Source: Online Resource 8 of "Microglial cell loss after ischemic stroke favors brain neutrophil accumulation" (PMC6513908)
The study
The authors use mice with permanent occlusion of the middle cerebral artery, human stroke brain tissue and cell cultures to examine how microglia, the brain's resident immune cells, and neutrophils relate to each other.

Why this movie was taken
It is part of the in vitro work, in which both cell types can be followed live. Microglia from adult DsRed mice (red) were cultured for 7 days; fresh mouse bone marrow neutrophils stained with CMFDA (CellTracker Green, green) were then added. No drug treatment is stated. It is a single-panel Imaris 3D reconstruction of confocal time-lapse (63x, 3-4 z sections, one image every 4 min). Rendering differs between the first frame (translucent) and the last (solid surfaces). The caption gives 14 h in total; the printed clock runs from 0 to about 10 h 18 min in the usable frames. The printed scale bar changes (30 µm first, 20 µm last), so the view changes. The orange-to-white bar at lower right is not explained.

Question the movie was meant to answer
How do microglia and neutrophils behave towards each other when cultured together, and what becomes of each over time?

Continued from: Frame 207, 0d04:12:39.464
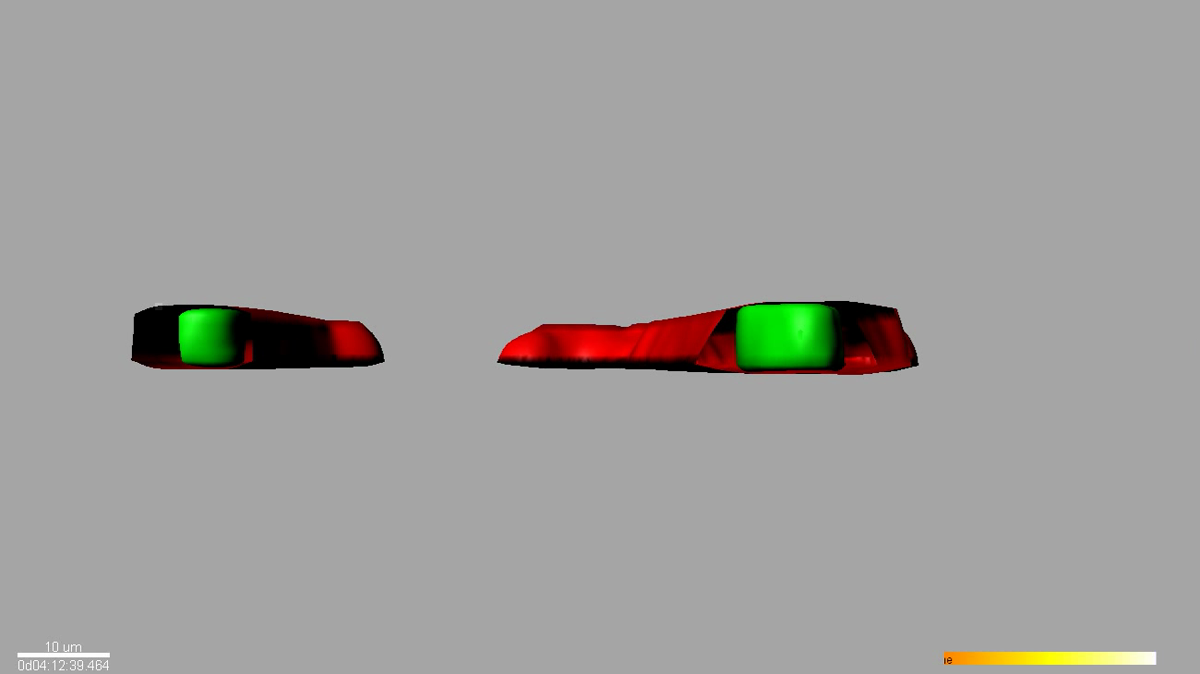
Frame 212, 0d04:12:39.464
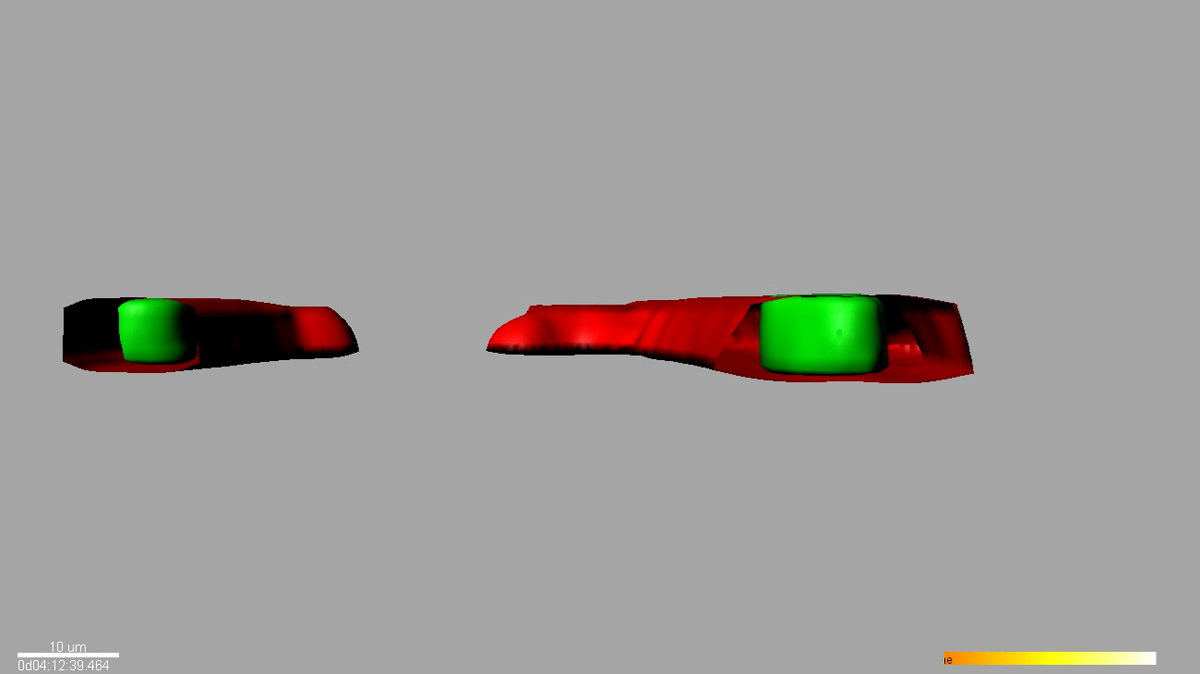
The clock is still at 4 h 13 min, so neither microglia has moved, sealed or digested its neutrophil since the last view. The view rises slightly, showing more of the DsRed floor in front of each CMFDA-labelled body. Each neutrophil therefore sits on a continuous base of microglial cytoplasm, as expected for a cell drawn deep into its host.

The roof is less convincing: in the larger microglia, the neutrophil's top now meets the upper edge, and the thin rim above it has nearly gone. That rim was probably the far wall, so an open cup or the top of the imaged volume remains possible. The ridge beside the smaller neutrophil also slips mostly from view, giving no further support for a phagosome wall.

The larger microglia's neutrophil now measures almost 12 µm with no time elapsed. Perspective enlarges it; the neutrophil has not swollen or spread. The other stays at about 6 µm, so the size difference between an older and a newer meal does not depend on this view.

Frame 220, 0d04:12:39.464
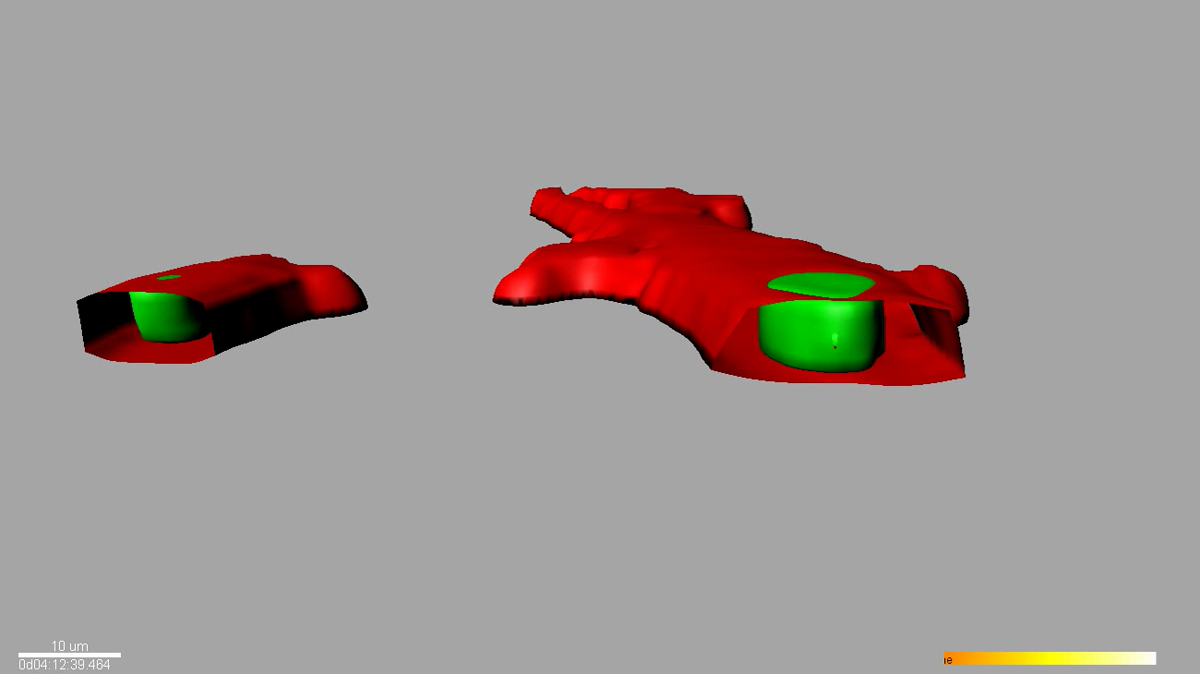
The clock is still at 4 h 13 min, so neither microglia has advanced, sealed or digested its neutrophil since the last view, but the view from above shows how far each has covered its target. On the shorter microglia, DsRed roofs almost the whole neutrophil, leaving a flush patch about 2 µm wide. On the larger one, a patch about 10 µm wide remains, with DsRed around it, including a narrow strip between the patch and the cut face. Both microglia therefore have at least a partial roof, so the upper rim should not be dismissed.

The difference fits two stages of engulfment, with the shorter cell, which began earlier, closer to closure. Its neutrophil is also the smaller one, so the patch may be tiny because the cargo has shrunk away from the top of the imaged volume. Imaging limit or surface threshold could set patch size too, so sealing stays unproven.

Away from its neutrophil, the larger microglia still has several broad lobes, so taking in a whole cell has not made it round up.

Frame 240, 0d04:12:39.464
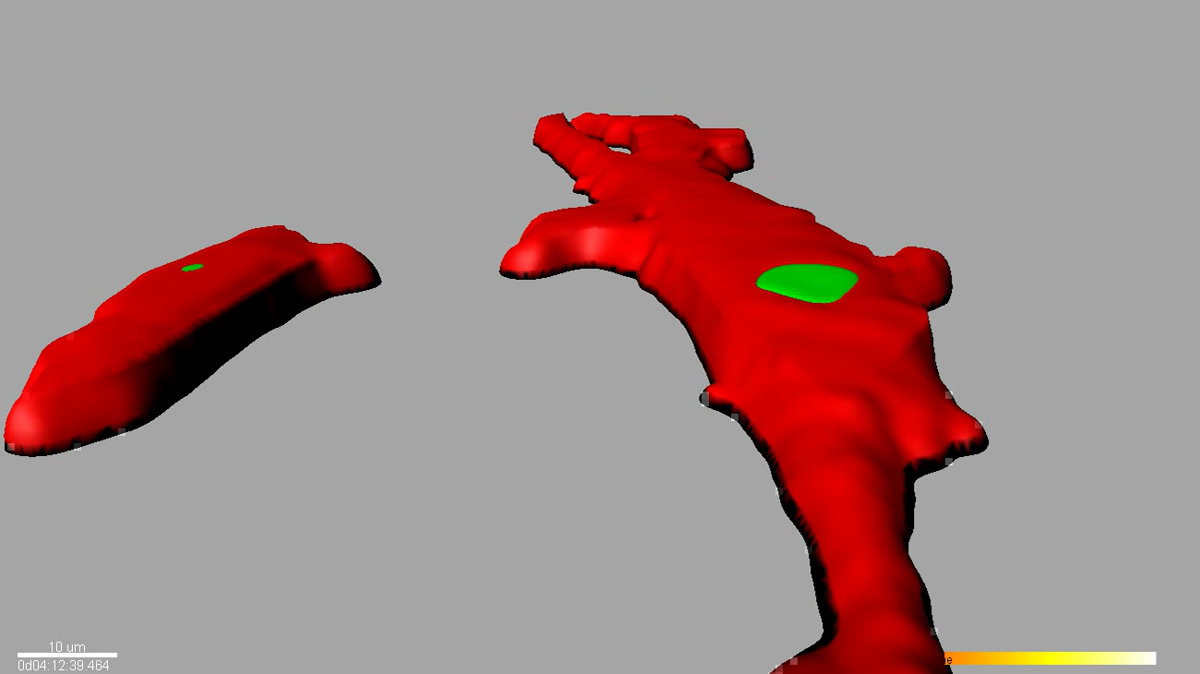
The clock is still at 4 h 13 min, so neither microglia has moved or closed over its neutrophil; the cut is removed and both cells appear whole again. Each neutrophil is now hidden except for its flush upper patch, and DsRed surrounds both patches on every side. The neutrophils therefore lie well inside their hosts' outlines, not in notches at the edge like the one the shorter microglia showed earlier, although the roof remains unproven.

The restored larger microglia also bears on how its neutrophil got there. The process still extends from the cell body, and the neutrophil sits several micrometres past its base, among the broad lobes. The microglia thus did not need to withdraw the whole process. Rearward flow of actin and membrane along it probably carried the neutrophil inward, though the neutrophil could have crawled partway. The process runs out of view, so its tip and the partner neutrophil cannot be assessed.

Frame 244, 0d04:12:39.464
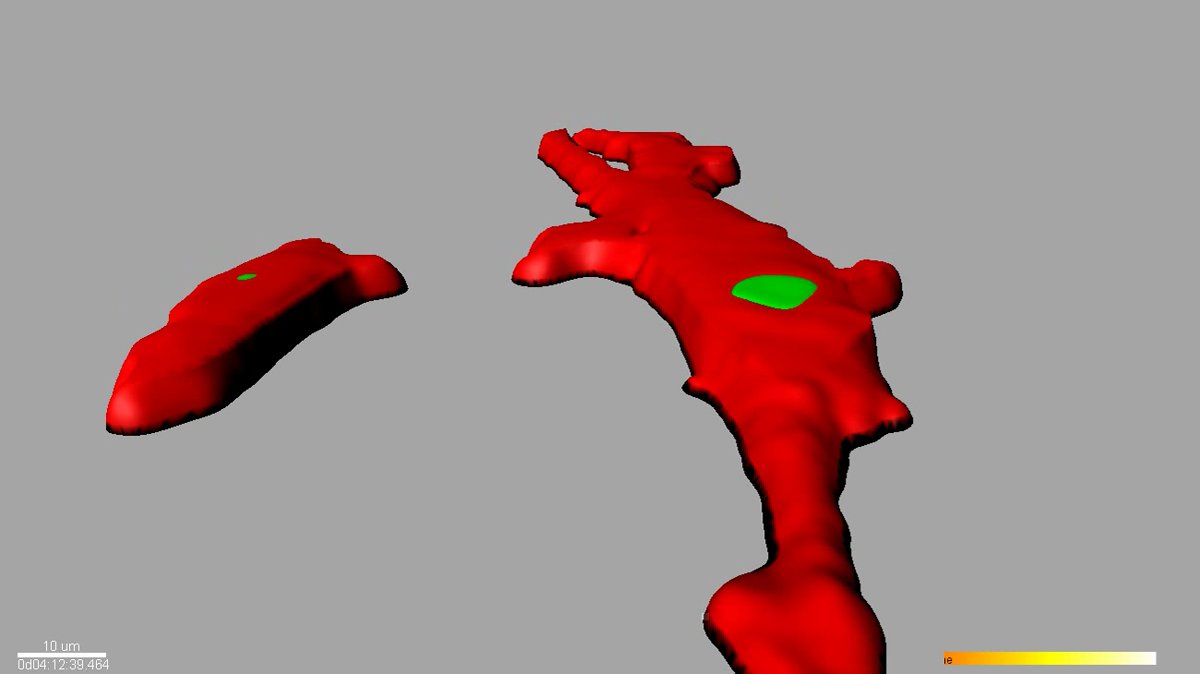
The clock is still at 4 h 13 min, so neither microglia has moved, sealed or digested its neutrophil; both patches shrink along with their hosts as the view draws back, so this is not closure.

The wider view brings in more of the larger microglia's process. It remains continuous with the cell body, narrows to a neck and then broadens into a two-lobed expansion, with no CMFDA exposed on the visible stretch. The microglia has therefore kept its reaching arm while holding a neutrophil in its body, which supports transport along the process over withdrawal of the whole arm. The expansion may be a spread, actin-rich adhesive region that anchors the process, or cytoplasm pooled there, but a single time point cannot tell. The far end is still out of view, so whether the partner neutrophil remains tethered cannot be checked here.

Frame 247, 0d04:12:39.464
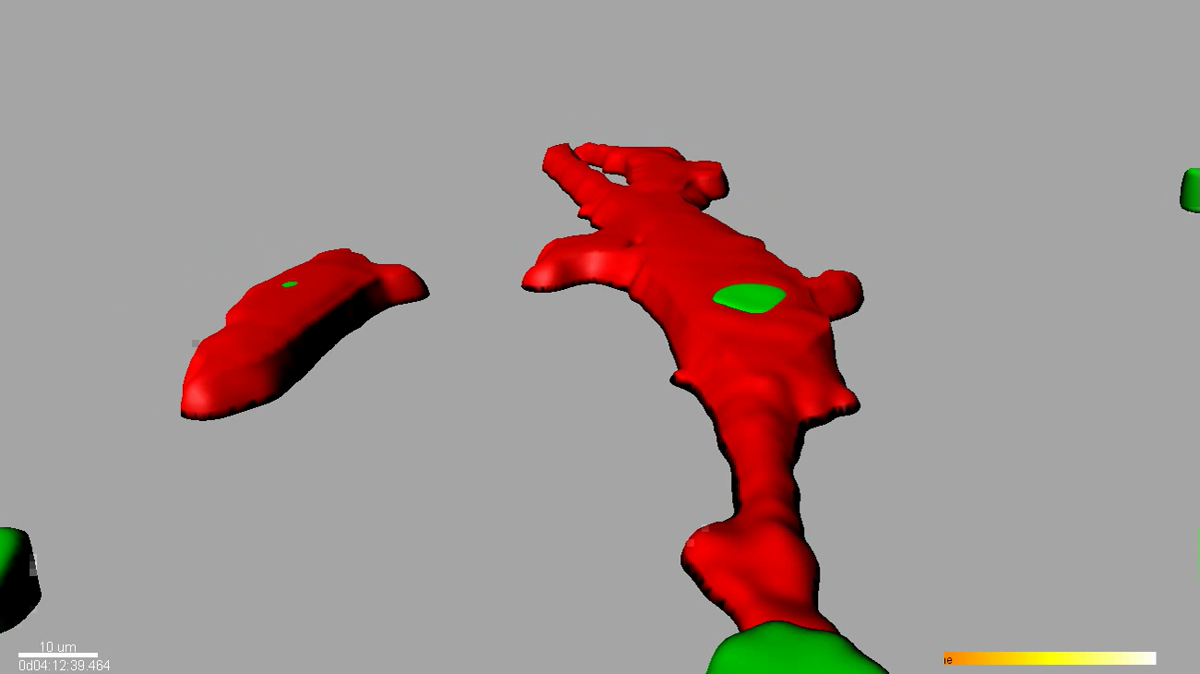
The clock is still at 4 h 13 min, so neither microglia has moved, sealed or digested its neutrophil, but the wider view answers the question left open about the partner neutrophil. It is still on the outer part of the larger microglia's process, where DsRed runs up to its edge with no visible gap and its upper face is bare. One microglia therefore appears to be holding a neutrophil in its body while keeping a second tethered at arm's length. This argues against an all-or-nothing response, in which a single meal makes the cell let go of other targets.

The two-lobed expansion lies just short of this neutrophil, so it may be membrane and actin gathered near the contact, perhaps an early wrapping attempt, as well as an anchor. The view cuts off whatever lies beyond the neutrophil, so how far it is wrapped, and whether the process continues past it as it did at 19 min, is unclear.

The lone neutrophil and a distant CMFDA-labelled body also return, both free of microglia.

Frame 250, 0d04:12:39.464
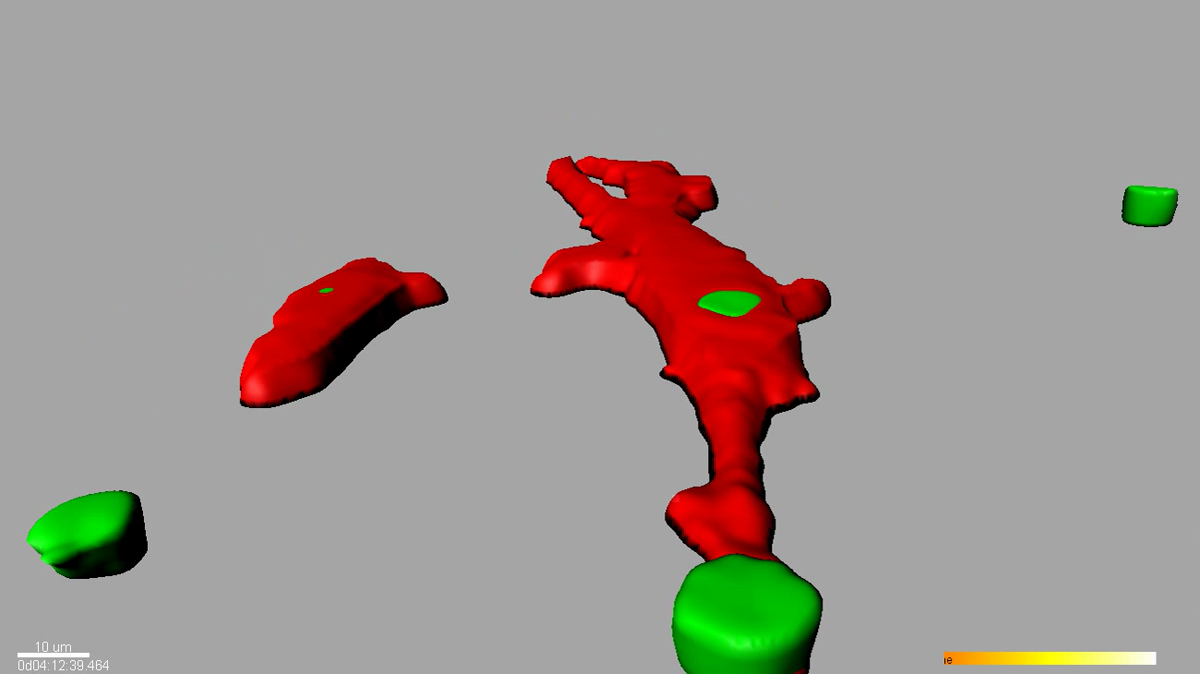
The clock is still at 4 h 13 min, so neither microglia has moved, sealed or digested its neutrophil, but the wider view shows how differently the neutrophils are held. The partner on the larger microglia's process is almost fully in view: its top and near side are bare, and it stands clear of the DsRed rather than sunk into it. That fits adhesion with little wrapping, and contrasts with the neutrophil buried in the same cell's body. Contact alone has therefore not led to equal uptake at both places, perhaps because the thin process has too little membrane and cytoplasm to enclose a whole cell. A sliver of DsRed just beyond this neutrophil suggests that the process continues beneath or beside it.

The lone neutrophil, now whole in view, has a notched, tapering end and no DsRed contact. The notch could be a small protrusion, early blebbing or uneven loss of dye, but a still surface cannot distinguish them.

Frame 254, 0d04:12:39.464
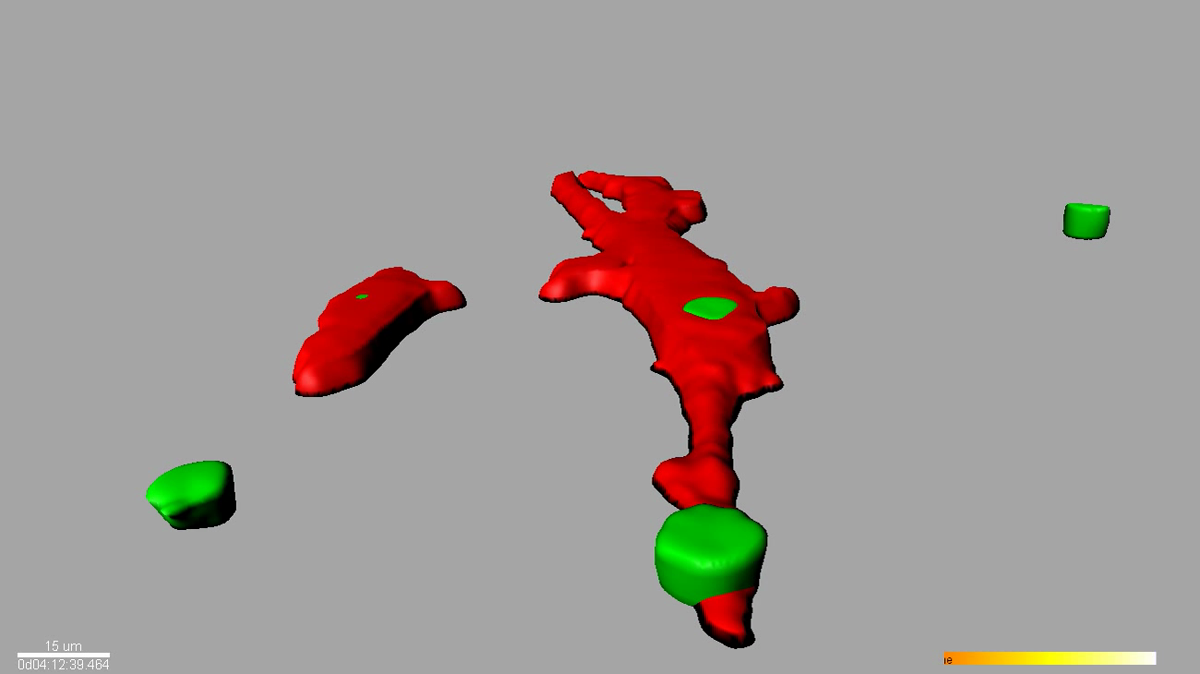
The clock is still at 4 h 13 min, so neither microglia has moved, sealed or digested its neutrophil, but drawing back reveals the free end of the larger microglia's process. A tapered DsRed tip extends several micrometres past the partner neutrophil, emerging at its base, so this neutrophil sits astride the process and is not held at its tip.

The process therefore probably runs beneath the neutrophil and grips it along its shaft, as adhesion receptors spread over the membrane would allow. DsRed on both sides could also be the start of a cup, but the bare upper and side faces show little wrapping. The neutrophil hides the junction, so a separate DsRed fragment cannot be excluded, although DsRed beyond the pair at 19 min favours one continuous process.

The lone neutrophil and distant CMFDA-labelled body remain free of visible microglial contact.

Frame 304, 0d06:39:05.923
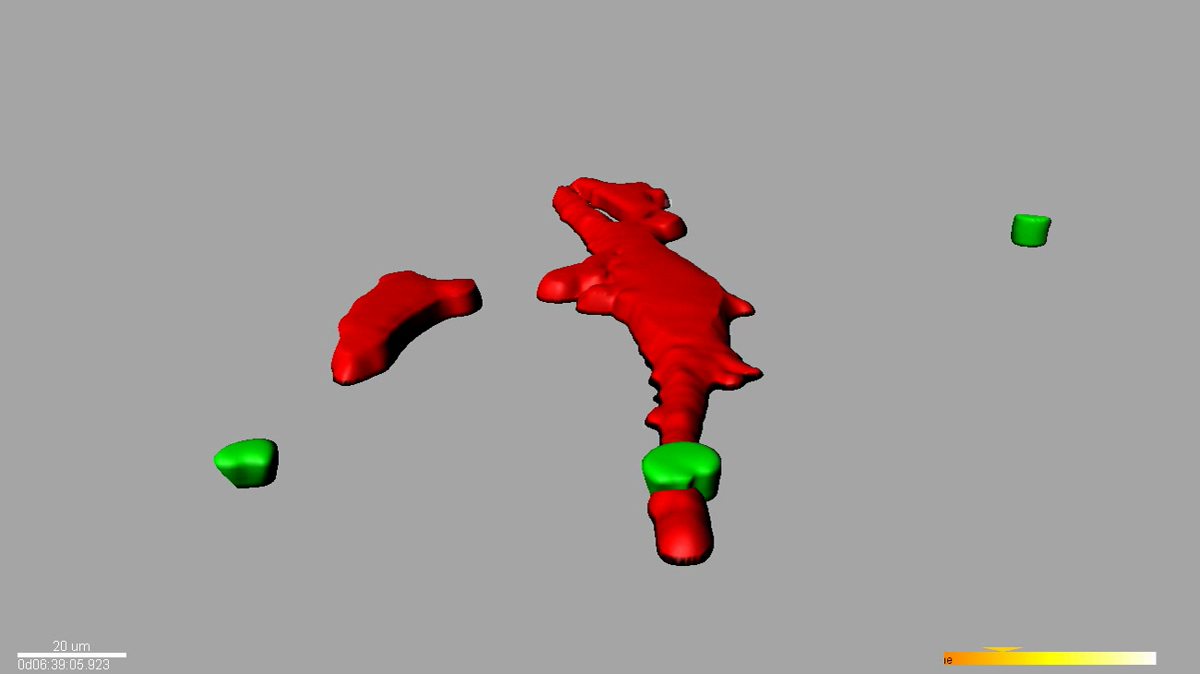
Both engulfed neutrophils fade from the surfaces of their hosts. The larger microglia's patch is gone by about 4 h 17 min and the shorter one's by about 4 h 32 min, and neither returns by 6 h 39 min. Fluorescence of the same field (Online Resource 9) points to loss of dye, not covering alone. In the larger microglia, CMFDA is nearly gone by about 4 h 25 min, while a DsRed-free cavity about 8 µm wide, ringed by DsRed, outlasts it and then fills in. In the shorter one, the CMFDA body shrinks to a speck by about 5 h. A distant free neutrophil stays bright, so bleaching cannot explain this. A phagosome acidifying or digesting its cargo fits, as does leakage from a dying cell; in zebrafish microglia, lysosomes fuse about 10 min after phagosome formation (PMC9674339).

The larger microglia also tries for its second neutrophil. Its process tip spreads into a broad lobed sheet, and at about 4 h 42 min DsRed encircles the neutrophil, leaving its top bare, like a phagocytic cup. Five minutes later the neutrophil's side is bare again. The sheet spreads around its base once more at 4 h 56 min and has withdrawn by 5 h 16 min, so these attempts failed. The neutrophil then shifts toward the cell body, and DsRed meets a notch in its side at 6 h 39 min. A first meal has not stopped further attempts. The untouched neutrophils remain free.

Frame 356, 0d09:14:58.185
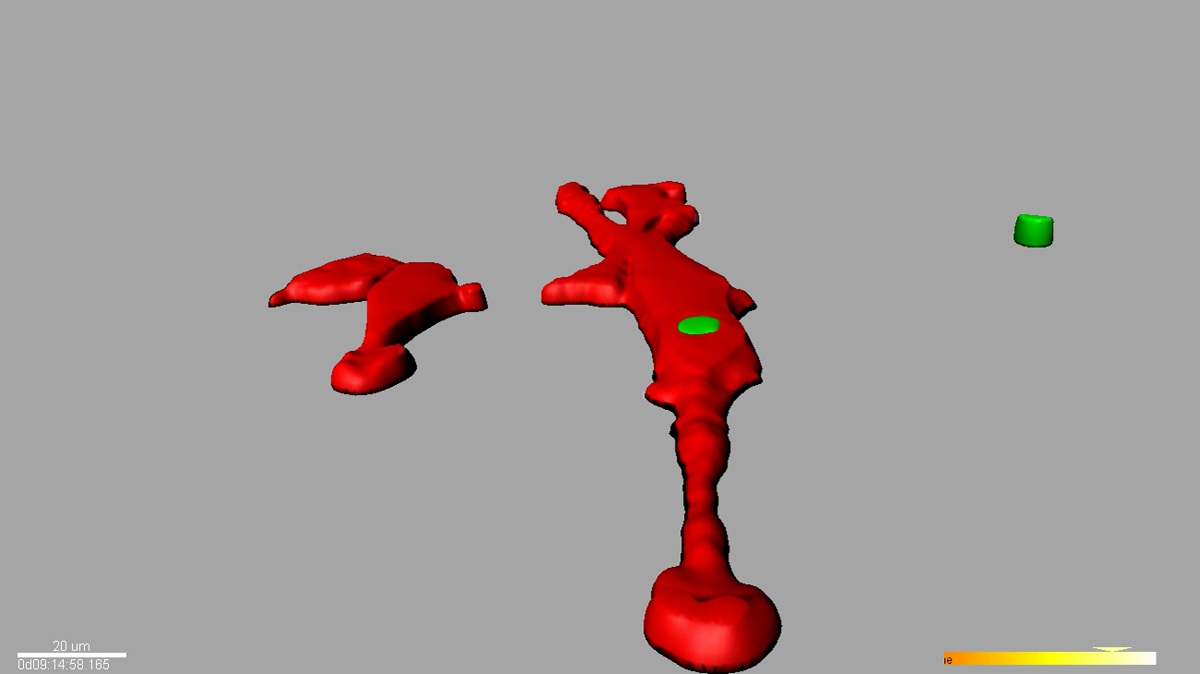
The larger microglia takes in its second neutrophil, by the same route as the first. Until about 8 h 30 min the process draws in to a short stub while the neutrophil creeps toward its base, where a broad ruffle swells. From about 8 h 46 min the neutrophil speeds up, covering at least 16 µm in half an hour; it meets the edge of the cell body by about 9 h 05 min, and at 9 h 15 min only a flush CMFDA patch shows farther in. It can be followed there almost step by step, so the patch is very probably this neutrophil and not the first one resurfacing.

During this last run the process grows the opposite way, its tip swelling into a broad pad. So shortening brought the two closer, but the microglia did not finish by reeling in its arm. Rearward actin flow could carry adhered cargo inward while new membrane spreads at the tip, although the neutrophil may have crawled. Both burials happened at the cell body, fitting the idea that a thin process lacks membrane for wrapping.

The shorter microglia spreads a foot-like end and a side lobe that separates and rejoins, perhaps partly the third microglia touching it. The lone neutrophil's surface drops out from about 7 h 38 min, yet reappears in the same place at 9 h 10 min, so a faint cell is probably flickering around the detection limit; it has neither left nor been eaten. The distant one persists.

